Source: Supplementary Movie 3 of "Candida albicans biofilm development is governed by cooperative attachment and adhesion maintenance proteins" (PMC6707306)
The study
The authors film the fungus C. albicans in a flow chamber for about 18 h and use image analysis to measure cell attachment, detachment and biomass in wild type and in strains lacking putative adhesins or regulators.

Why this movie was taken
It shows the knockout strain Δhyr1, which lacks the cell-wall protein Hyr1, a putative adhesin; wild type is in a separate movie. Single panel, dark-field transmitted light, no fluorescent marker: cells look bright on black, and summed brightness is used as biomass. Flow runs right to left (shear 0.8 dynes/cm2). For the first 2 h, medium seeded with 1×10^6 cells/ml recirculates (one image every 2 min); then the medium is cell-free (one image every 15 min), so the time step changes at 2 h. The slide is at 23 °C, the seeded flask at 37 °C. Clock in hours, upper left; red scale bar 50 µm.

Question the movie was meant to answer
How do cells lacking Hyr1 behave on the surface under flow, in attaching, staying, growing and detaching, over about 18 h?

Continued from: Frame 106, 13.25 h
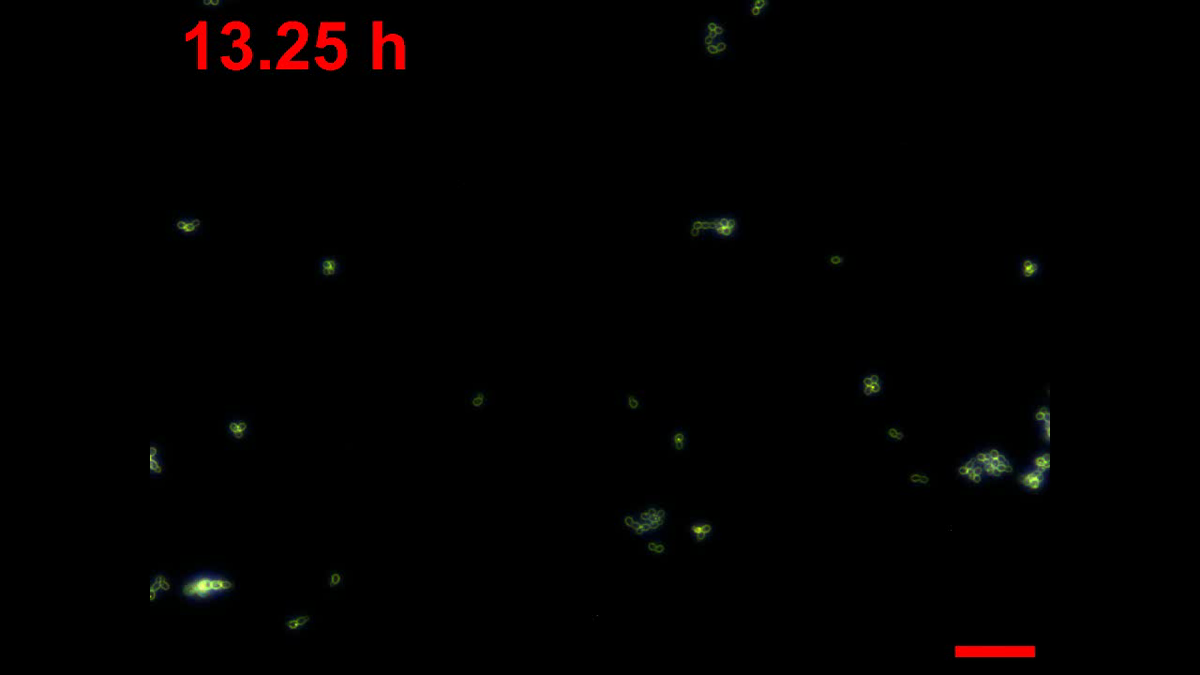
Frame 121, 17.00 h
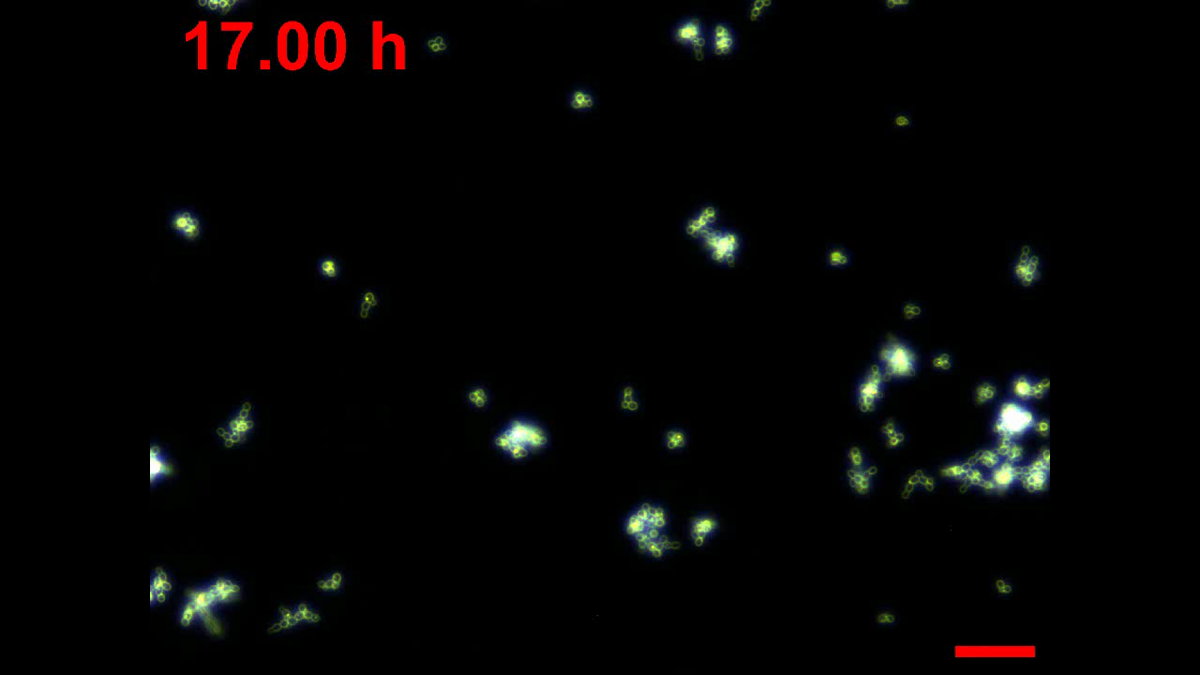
Δhyr1 cells are rebuilding biomass through budding and recapture, and losses are now rare. Nearly every group left at 13.25 h is still in place. Several single or newly budded yeasts became clusters of about four cells, suggesting a doubling time of roughly 2–3 h at 23 °C. The flat upstream group extended chains and met its neighbours, while another flat group absorbed the adjacent pair and thickened.

Large aggregates also appeared too suddenly for budding: one beside the flat upstream group by 14.50 h and a two-part mass in mid-field by 15.75 h, which later compacted. Both have held since. They were probably shed upstream and recaptured, adding biomass in steps.

Another arrival upstream crept about 20 µm downstream by 16.50 h, then about 50 µm more by 17.00 h, coming to rest beside an attached cluster. Two small clumps now lie near its former site and path, probably fragments it left, so rolling can seed the surface. Growth remains mainly yeast-like, with no long hyphae visible.

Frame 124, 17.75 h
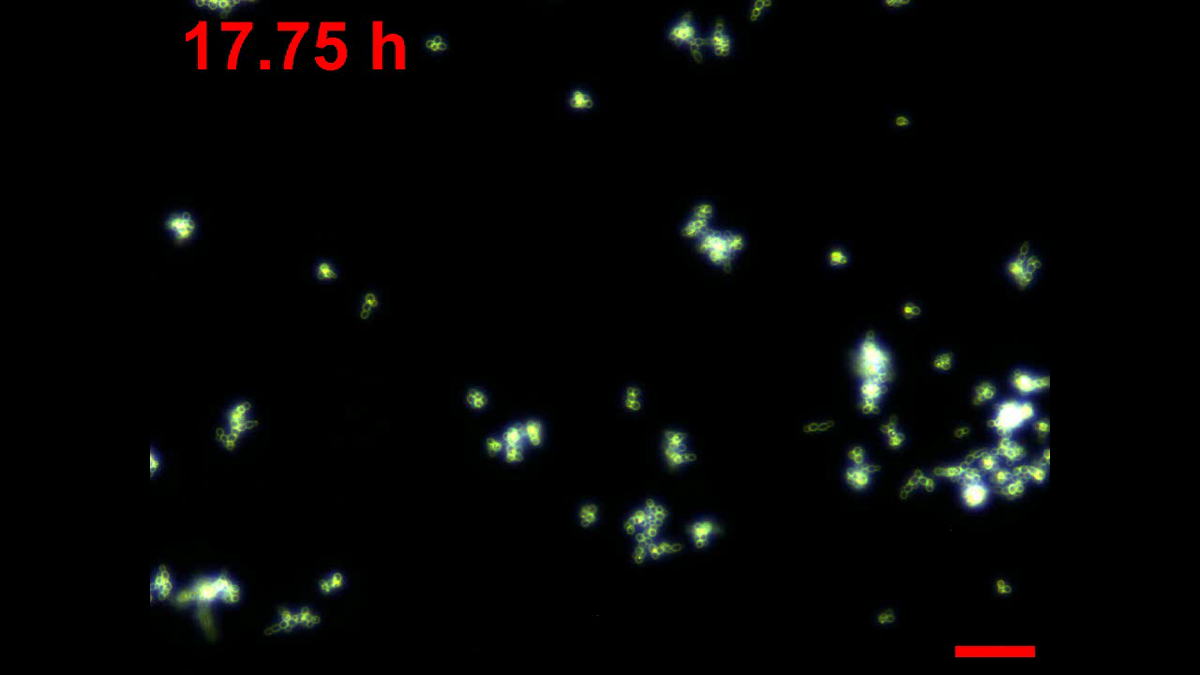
The Δhyr1 aggregates are still being rearranged by flow, because parts of them hold more weakly than their bases. The bright body beside an attached cluster was dragged about 15–20 µm by 17.75 h and now joins it, while the cluster stayed anchored. A bright clump on the flat upstream group shifted about 20 µm downstream in two steps, uncovering separate cells that held beneath it. It probably rolled over loosely bonded neighbours.

The mid-field mass I described as compacted opened by 17.50 h into flatter, dimmer clumps, probably after cells standing above the surface slumped or were shed, so its compaction was not lasting.

Recapture continues: a cluster, a chain of elongated cells and a budded yeast appeared by 17.50 h and stayed, and another group gained several cells abruptly by 17.75 h. Budding adds biomass slowly. Without Hyr1, this field near the end still holds patchy, mainly yeast-like clusters with no long hyphae or mat. Wild type is also mainly yeast-like at this time but covers far more of the surface, so sparse cover, rather than yeast form, is what sets the mutant apart.

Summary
Flow delivers Δhyr1 cells to the surface and also pulls them off, so biomass reflects capture, budding and loss. Between 0.30 and 0.73 h few cells were attached, and most arrivals in clear view left within minutes. Recruitment then outpaced loss, giving 18 attached cells or clumps by 2.00 h, many already budded on arrival. All 18 held into cell-free medium at 2.25 h. By 6.00 h some were budding slowly while others slid, detached or stayed idle. By 9.75 h biomass was concentrated in fewer, larger aggregates. The population in view was replaced almost completely at 10.00 and 11.50 h, probably by sweeps, though a changed field is not excluded. At 13.25 h about three-quarters of the biomass was stripped while a flat group held, so that loss was real. From 13.25 to 17.75 h, budding and probable recapture of shed aggregates rebuilt patchy, mainly yeast-like clusters, with no long hyphae or mat.

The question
Cells lacking Hyr1 attach (2.00 h), can hold for hours, and grow mainly by budding (13.25–17.00 h), so Hyr1 is not essential for any of these. Retention is uneven: single cells left after minutes (0.33, 0.60, 0.67 h), others after hours (4.00–6.00 h), and larger aggregates rolled, split or were lost (6.25, 7.25, 10.75, 13.25 h).

The wild-type movie shows where the mutant differs. At 2.00 h wild type held about 60–66 groups against 17–18. During seeding wild type gained roughly 60 groups and lost about 2, while Δhyr1 gained about 25 and lost about 9. At 17.75 h Δhyr1 had about 30% of the wild-type brightness. This supports weaker capture and weaker early retention without Hyr1. Later loss is less clearly specific, because wild type also shed and resettled groups abruptly. There is one movie per strain, delivery of cells was not matched, and group counts miss mergers, so replicates and a complemented strain are needed.

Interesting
1. Loss comes in bursts, and not only in the mutant: wild type shows 15-min replacements (for example by 2.75 and 6.50 h) with survivors exactly in place. The largest wild-type steps I measured removed about a third of the brightness, against three-quarters in Δhyr1 at 13.25 h. The bursts are well supported; their cause, the protection of flat groups by many contacts, and greater severity without Hyr1 are guesses. Test with faster imaging, pressure and bubble records, and stepped shear on groups of measured height.

2. Rolling aggregates may seed the surface. One crept about 70 µm by 17.00 h and small clumps then lay near its path. Earlier work in this kind of chamber also described new colonies from cells detached upstream [PMC5715965]. I am moderately confident, since the shedding itself was not seen. Test by mixing two fluorescently tagged Δhyr1 populations and tracking them every few seconds.

3. Hyr1 is known from hyphae, yet the clearest difference from wild type appears during seeding, when both strains are mainly yeast. Wild type at this slide temperature also grows mainly as yeast clusters, here and in earlier work [PMC5715965], so the lack of long hyphae is not a mutant trait. The 37 °C flask may switch on HYR1 before cells reach the slide, or the difference may come from unequal delivery or strain background; this is speculative. Test with a HYR1 reporter in cells leaving the flask, matched cell flux, and a complemented strain.

